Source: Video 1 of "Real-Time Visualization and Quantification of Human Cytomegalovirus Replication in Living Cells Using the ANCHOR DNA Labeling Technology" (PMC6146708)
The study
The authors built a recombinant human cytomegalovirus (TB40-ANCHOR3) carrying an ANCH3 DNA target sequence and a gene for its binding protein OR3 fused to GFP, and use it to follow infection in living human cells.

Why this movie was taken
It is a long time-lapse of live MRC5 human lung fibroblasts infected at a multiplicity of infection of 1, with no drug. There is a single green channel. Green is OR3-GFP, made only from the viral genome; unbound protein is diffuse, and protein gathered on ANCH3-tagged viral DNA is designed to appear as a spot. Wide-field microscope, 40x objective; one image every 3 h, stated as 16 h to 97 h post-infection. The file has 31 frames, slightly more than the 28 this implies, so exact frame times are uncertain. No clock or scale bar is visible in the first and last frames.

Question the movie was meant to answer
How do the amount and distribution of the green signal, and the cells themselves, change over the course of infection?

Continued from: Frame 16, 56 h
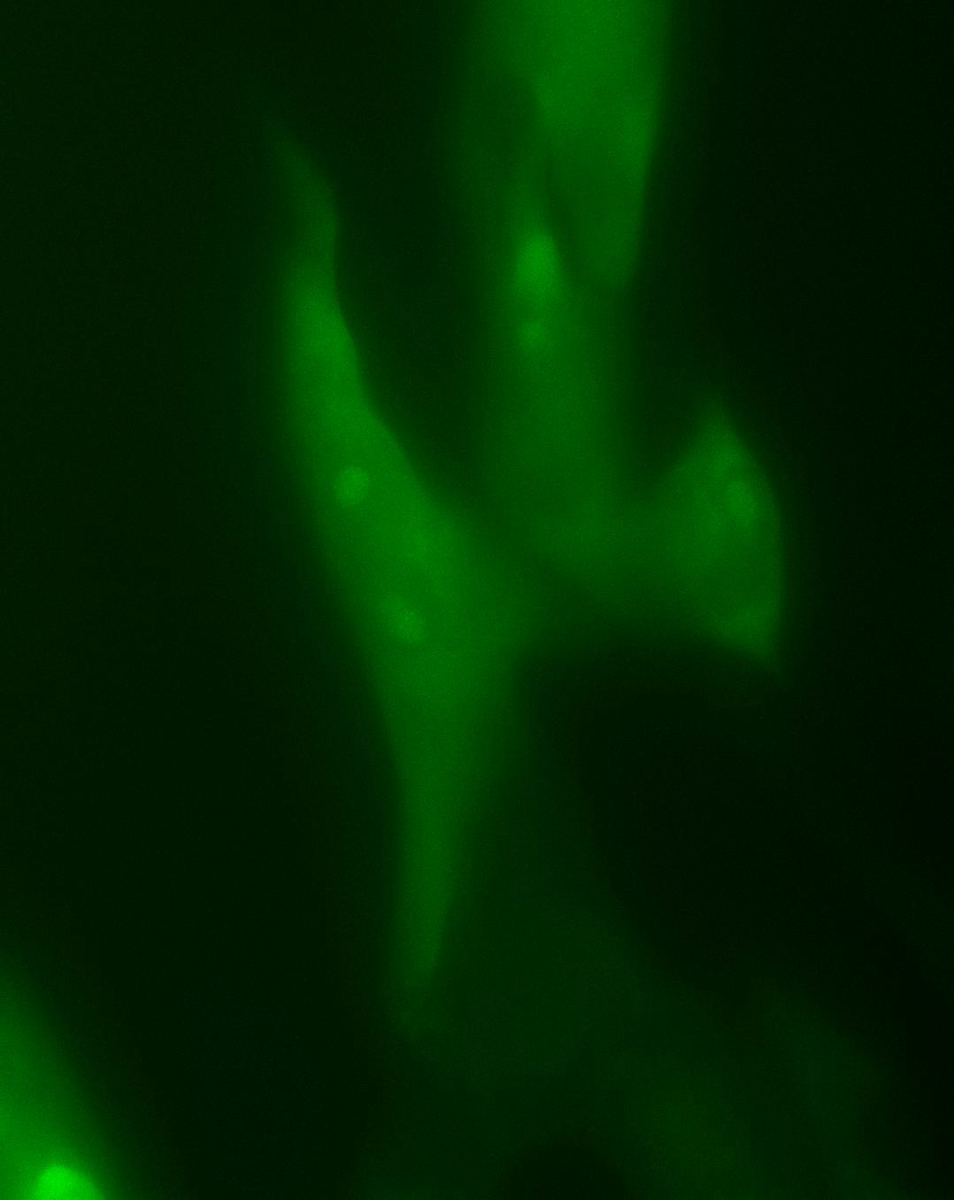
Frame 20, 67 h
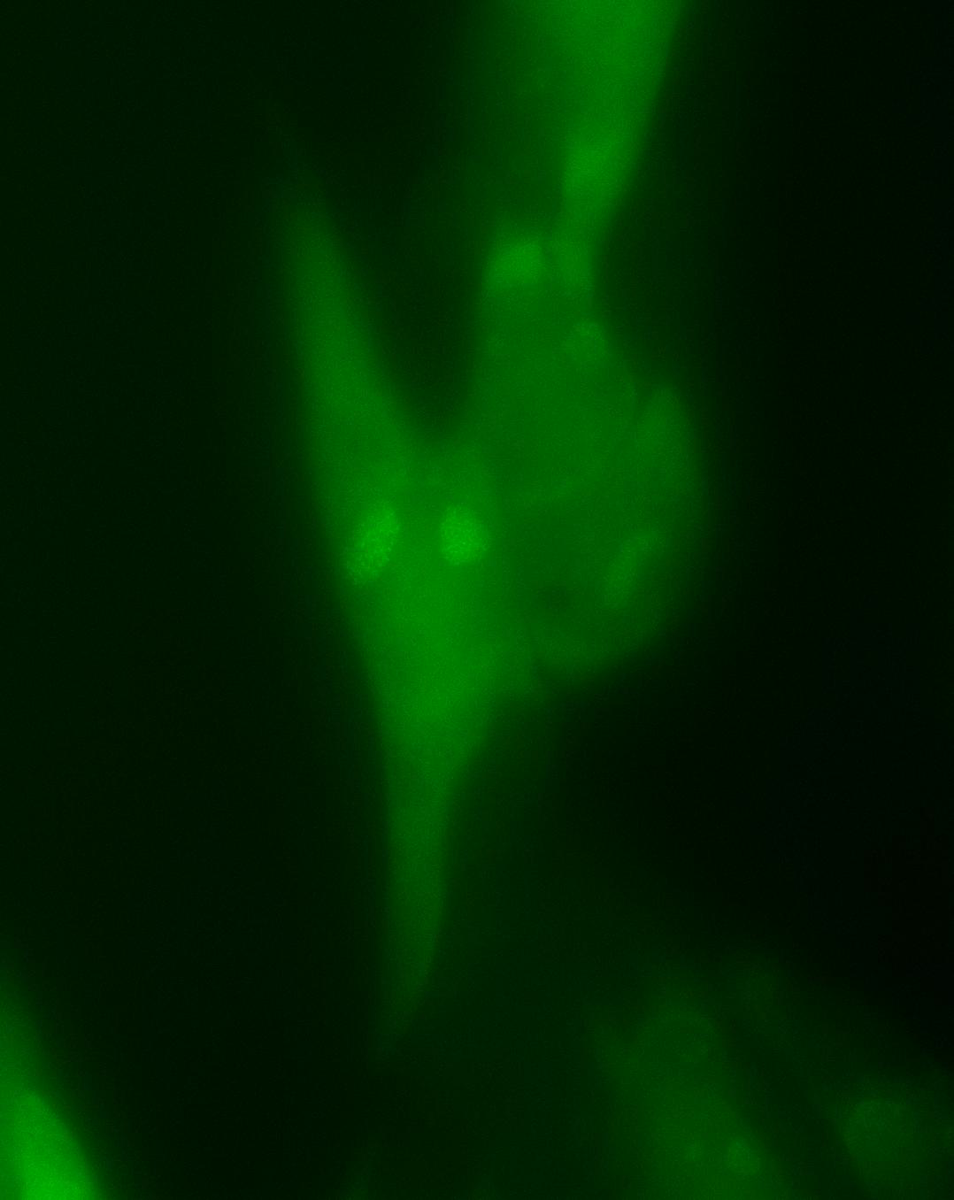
Viral replication compartments in the central fibroblast are probably now expanding as viral DNA accumulates. Its two OR3-GFP bodies brighten by 59 h, then enlarge most visibly from 62 to 67 h, reaching a little over twice their 56 h area. The OR3-GFP they hold above the surrounding cytoplasm rises about fourfold, so protein is gathering on them faster than they spread. Both turn granular, as expected if OR3-GFP coats many clustered genomes or packed sites of synthesis. Growth, brightening and this texture make nucleoli less likely, though better focus may sharpen the grain.

The bodies draw closer, and between 62 and 65 h their lengthwise alignment turns crosswise. The nucleus probably rotated or changed shape, and they remain separate rather than merging.

The right-hand cell's body elongates but stays dim, so cells still differ in progress. Its outline rounds, and a visible boundary with the middle cell supports contact over fusion. Dim cells at lower right now show small spots within rounder zones, perhaps nuclei at an earlier stage; improved focus could contribute.

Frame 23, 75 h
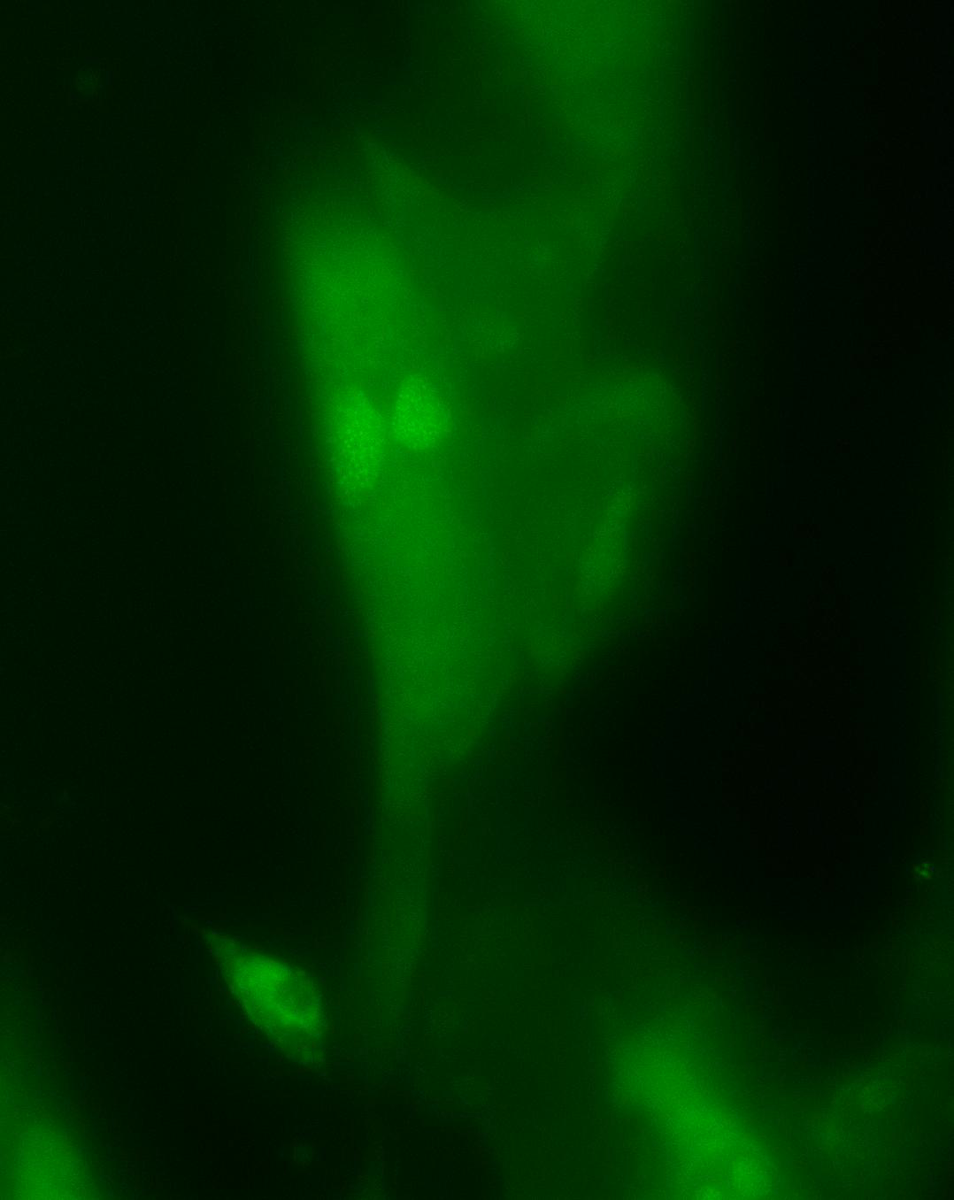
Viral replication compartments in the central fibroblast keep expanding, probably as more viral DNA accumulates, though proportionally more slowly than just before 67 h. Its two granular OR3-GFP bodies gain about 60% in area, and the OR3-GFP they hold above the surrounding cytoplasm roughly doubles. The gap between them narrows, yet they stay distinct. After 70 h both shift together toward the cell's upper end, probably because the nucleus is being carried there, and by 75 h the arm above them has become broad and blunt.

The right-hand cell's body lengthens into a clearer spindle, and the middle cell shows one or two faint bodies that change position, so these cells still lag. One lower-right fibroblast brightens and thickens until its two spots are largely hidden, while the cell beside it now shows one clear spot. Their OR3-GFP is therefore rising, but their compartments cannot be compared.

At 75 h a small spindle cell with mottled OR3-GFP around a dark oval appears below the central cell. Expression is unlikely to have risen that far in one interval, so it probably crawled or drifted in, perhaps as a shrunken, loosely attached infected cell; its fate is unclear.

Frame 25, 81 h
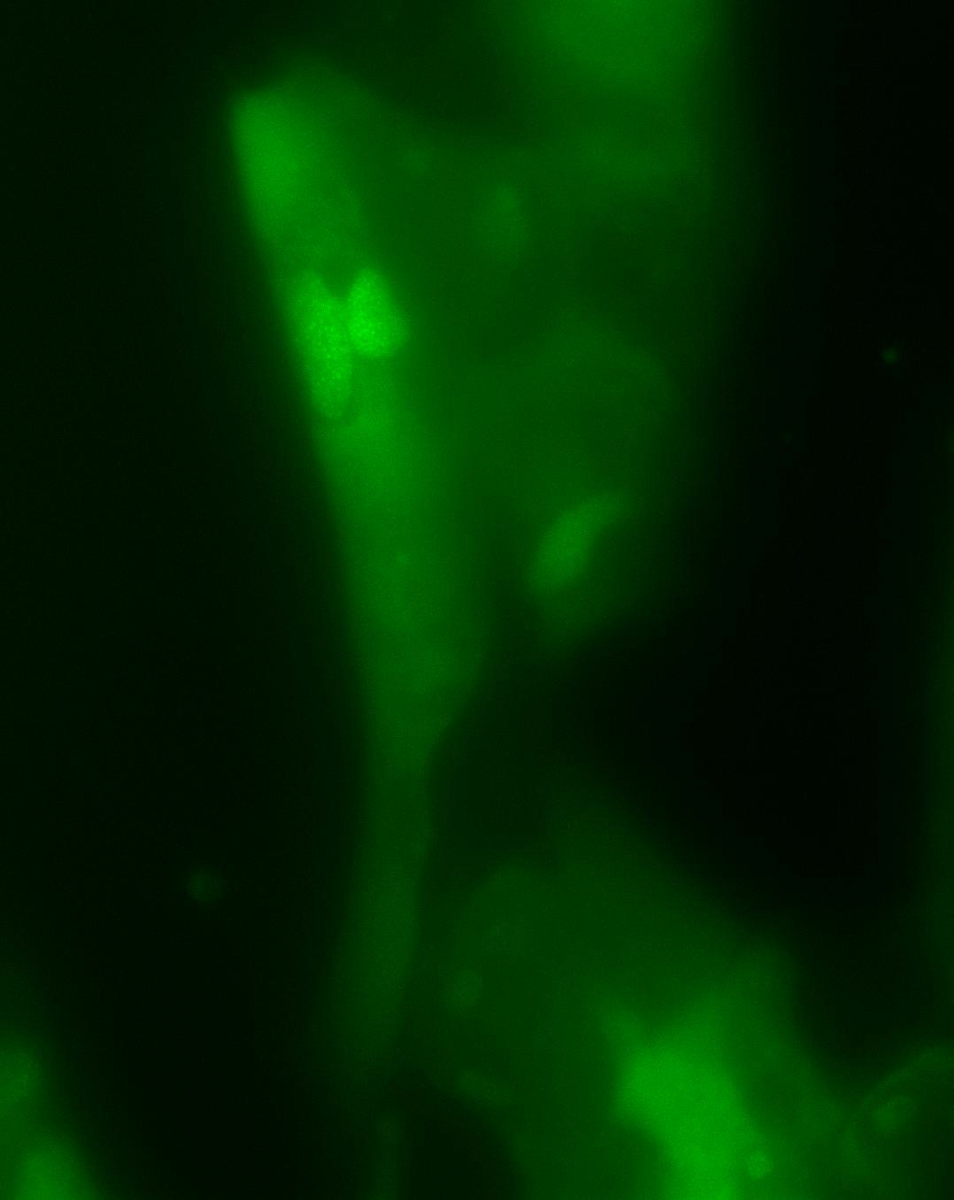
Viral replication compartments in the central fibroblast are still growing and now press together, probably as viral DNA fills the nuclear space between them. Its two granular OR3-GFP bodies gain roughly a third in area, the outer one mostly in length, and by 81 h they touch along one side. A notch still separates their upper ends, so this is contact or overlap in projection, not clear fusion. A thin dim margin below the outer body may be nucleoplasm with little OR3-GFP.

The cell itself advances, mostly before 78 h. Its broad end moves outward and the compartments keep pace, while the tail stays put, so the cell lengthens. The middle fibroblast's faint body travels the same way, suggesting the two cells are mechanically coupled.

The right-hand cell's body widens and brightens, consistent with delayed but continuing DNA accumulation, although sharper focus may contribute. The small spindle cell is gone by 78 h, which favours a loosely attached cell drifting through.

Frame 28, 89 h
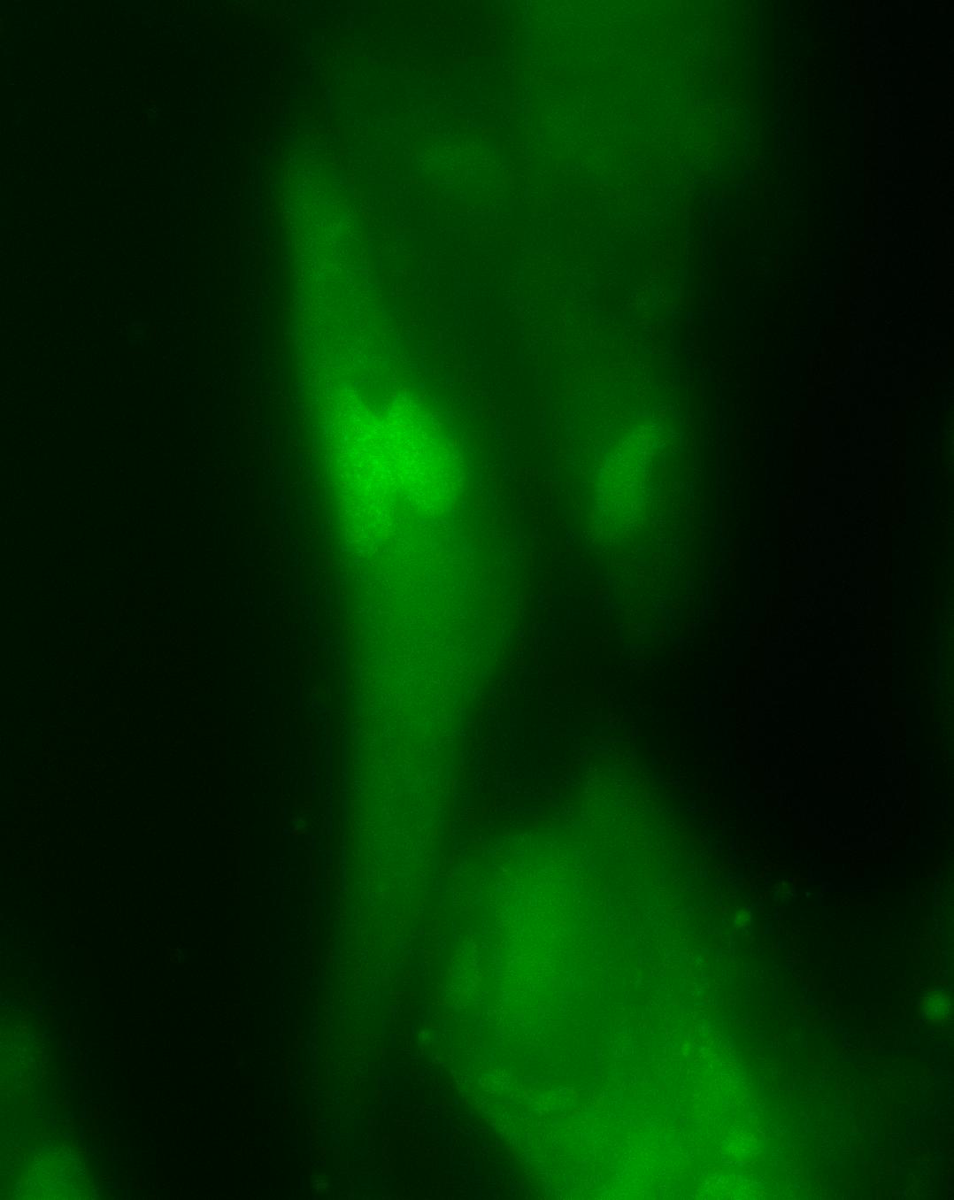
Viral replication compartments in the central fibroblast are now joining, probably because continued viral DNA accumulation has filled the space between them. Their OR3-GFP bodies share a broadening bright bridge from 84 h and form one granular, butterfly-shaped mass by 86 h, with notches above and below. The inner body accounts for most of the growth. This goes beyond the contact seen at 81 h, but overlap in a wide-field view still cannot be excluded.

The cell reverses its advance: its blunt upper end withdraws and tapers, mostly after 86 h, and the compartments move back with it. A darker gap opens toward the right-hand fibroblast, whose body shifts the opposite way, so that contact is loosening.

Below, the bright, thick mass spreads out while the neighbouring rounded region brightens at its centre. Several elongated OR3-GFP bodies ring that centre. In other work the infected nucleus curves around a juxtanuclear assembly compartment [PMC3447744], so these could be compartments in one curved nucleus, or in several nuclei of overlapped or fused cells; I cannot tell which. Many small spots appear at 89 h, some outside the cell outline. Vesicles, shed fragments or debris are likelier than replication compartments; virus release cannot be inferred.

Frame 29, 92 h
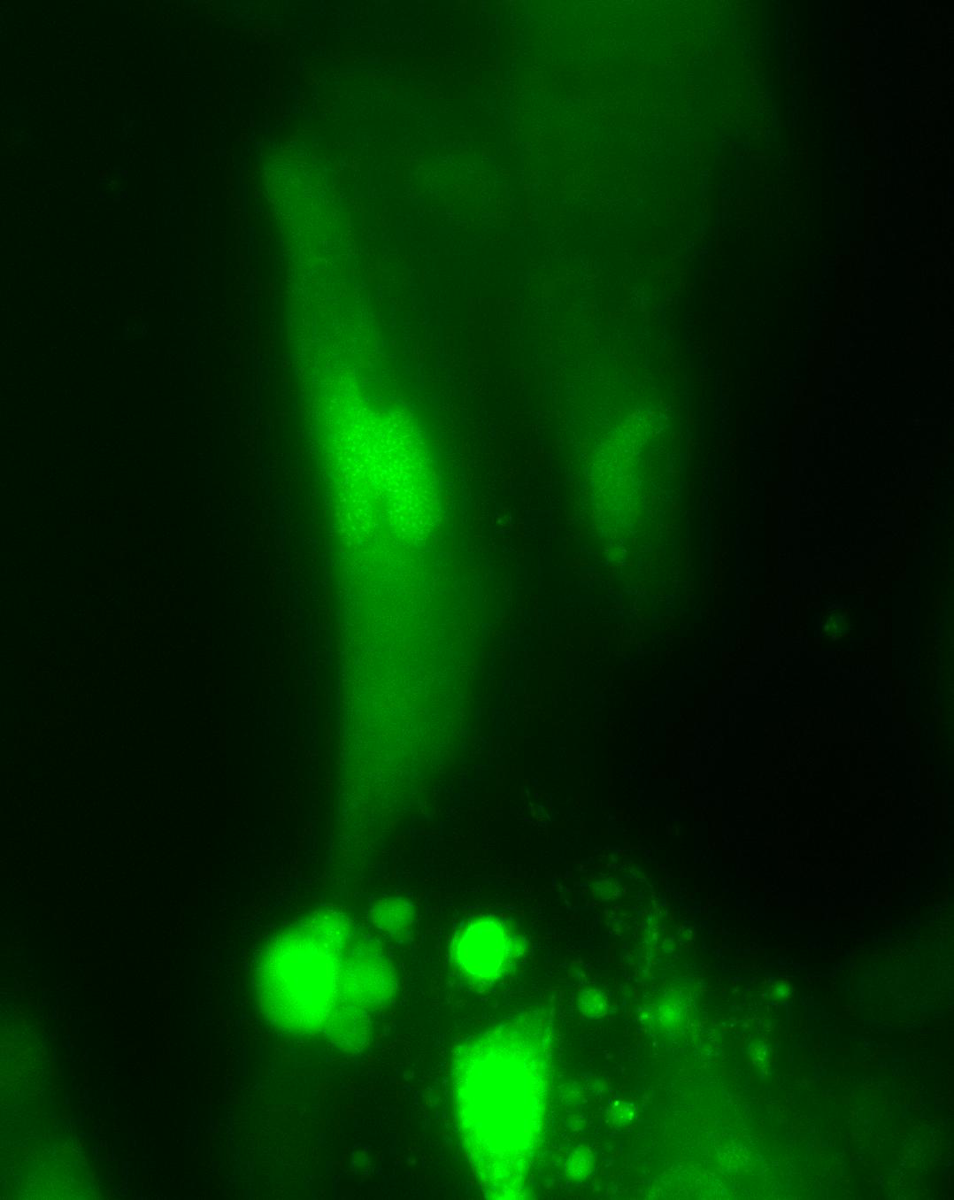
Some of the lower fibroblasts have probably collapsed late in infection. Within one interval, the broad sheet below the central cell gives way to a shrunken, angular cell body, two intensely bright rounded bodies with blebs, and a scatter of fragments where the cytoplasm had spread. At least one dimmer neighbour at lower right stays spread, with a rounded granular OR3-GFP body still inside. Detachment and contraction would concentrate OR3-GFP already made, so the sudden brightness need not mean new expression. The study's authors describe such blebbing in infected fibroblasts as lysis, and in their faster movie a blebbing fibroblast keeps most of its label for about two hours, so retained OR3-GFP does not prove intact membranes. Apoptosis cannot be told from other death here, and the rounded bodies may have drifted in. The spots seen at 89 h now look more like early fragmentation; virus release remains unproven.

The central fibroblast survives, but its tail shortens and narrows, perhaps through lost adhesion. Its replication compartments stay bridged yet no longer clearly grow, and a deeper lower notch weakens the case for complete fusion. The right-hand cell's body curves into a crescent without clearly losing area or OR3-GFP, probably through nuclear reshaping.

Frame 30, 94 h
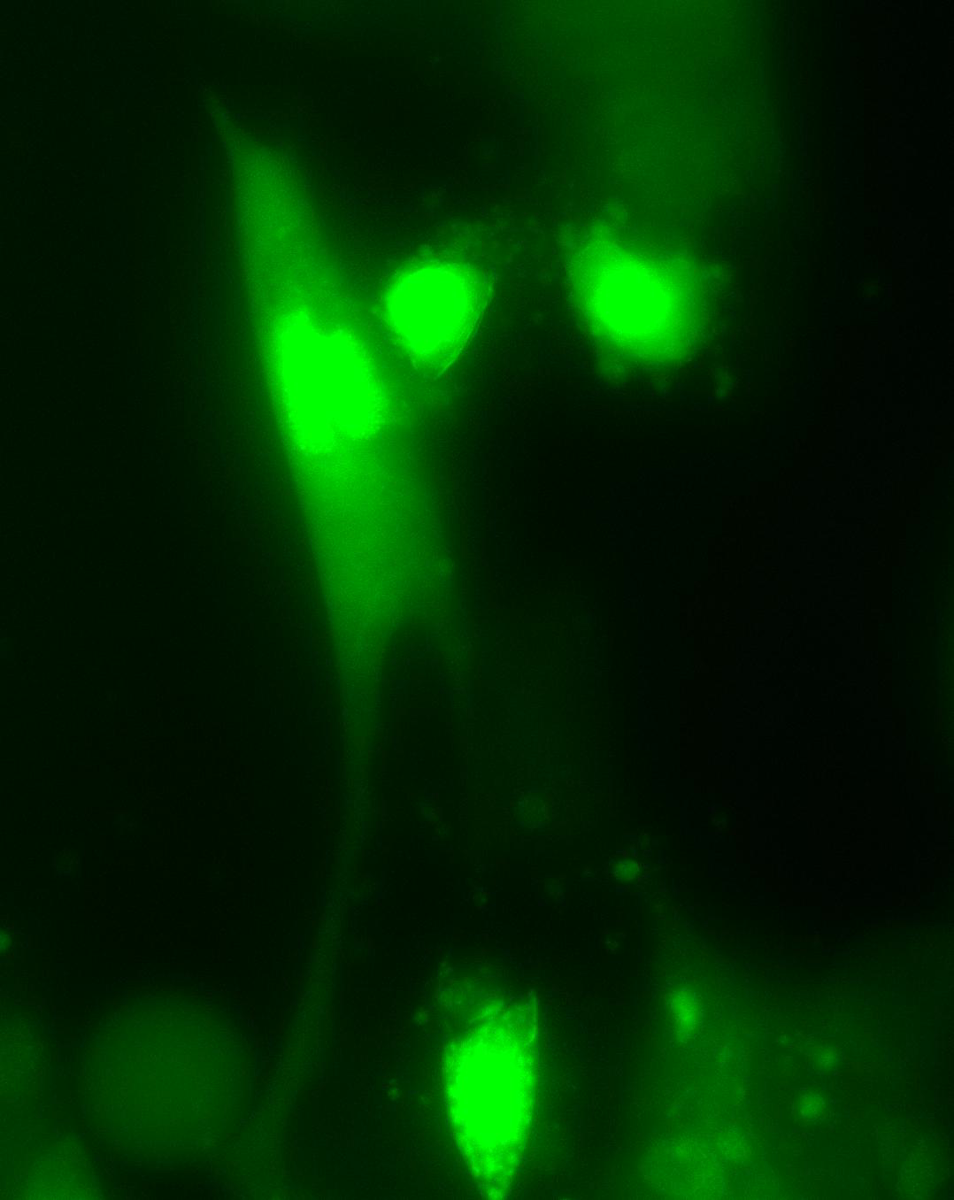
The middle and right-hand fibroblasts have probably collapsed, as the lower cells did at 92 h. Their dim spread bodies and faint compartments are gone, and two compact, blebbed bodies packed with OR3-GFP lie nearby amid small fragments. Cells drifting in are possible, but the simultaneous losses favour shrinkage and death. Another dim fibroblast above them is still spread.

The central fibroblast holds on but is contracting. Its outline shrinks by roughly a third, its cytoplasm brightens and its compartments saturate, yet its total OR3-GFP, a lower limit because of that saturation, hardly changes. Concentration of protein already made therefore explains the brightening without a burst of replication. In the same study's faster movie, a contracting fibroblast's nucleus also condenses and saturates within about half an hour while its total signal changes by only about a tenth. Saturation hides the granularity, and may be what nearly closes the lower notch. The cell narrows to a point above and forks below into a long, thin process, probably stretched between remaining adhesions as the body pulls upward.

Below, the blebbed rounded bodies have gone, probably detached; a smooth, dim disc may be one floating out of focus.

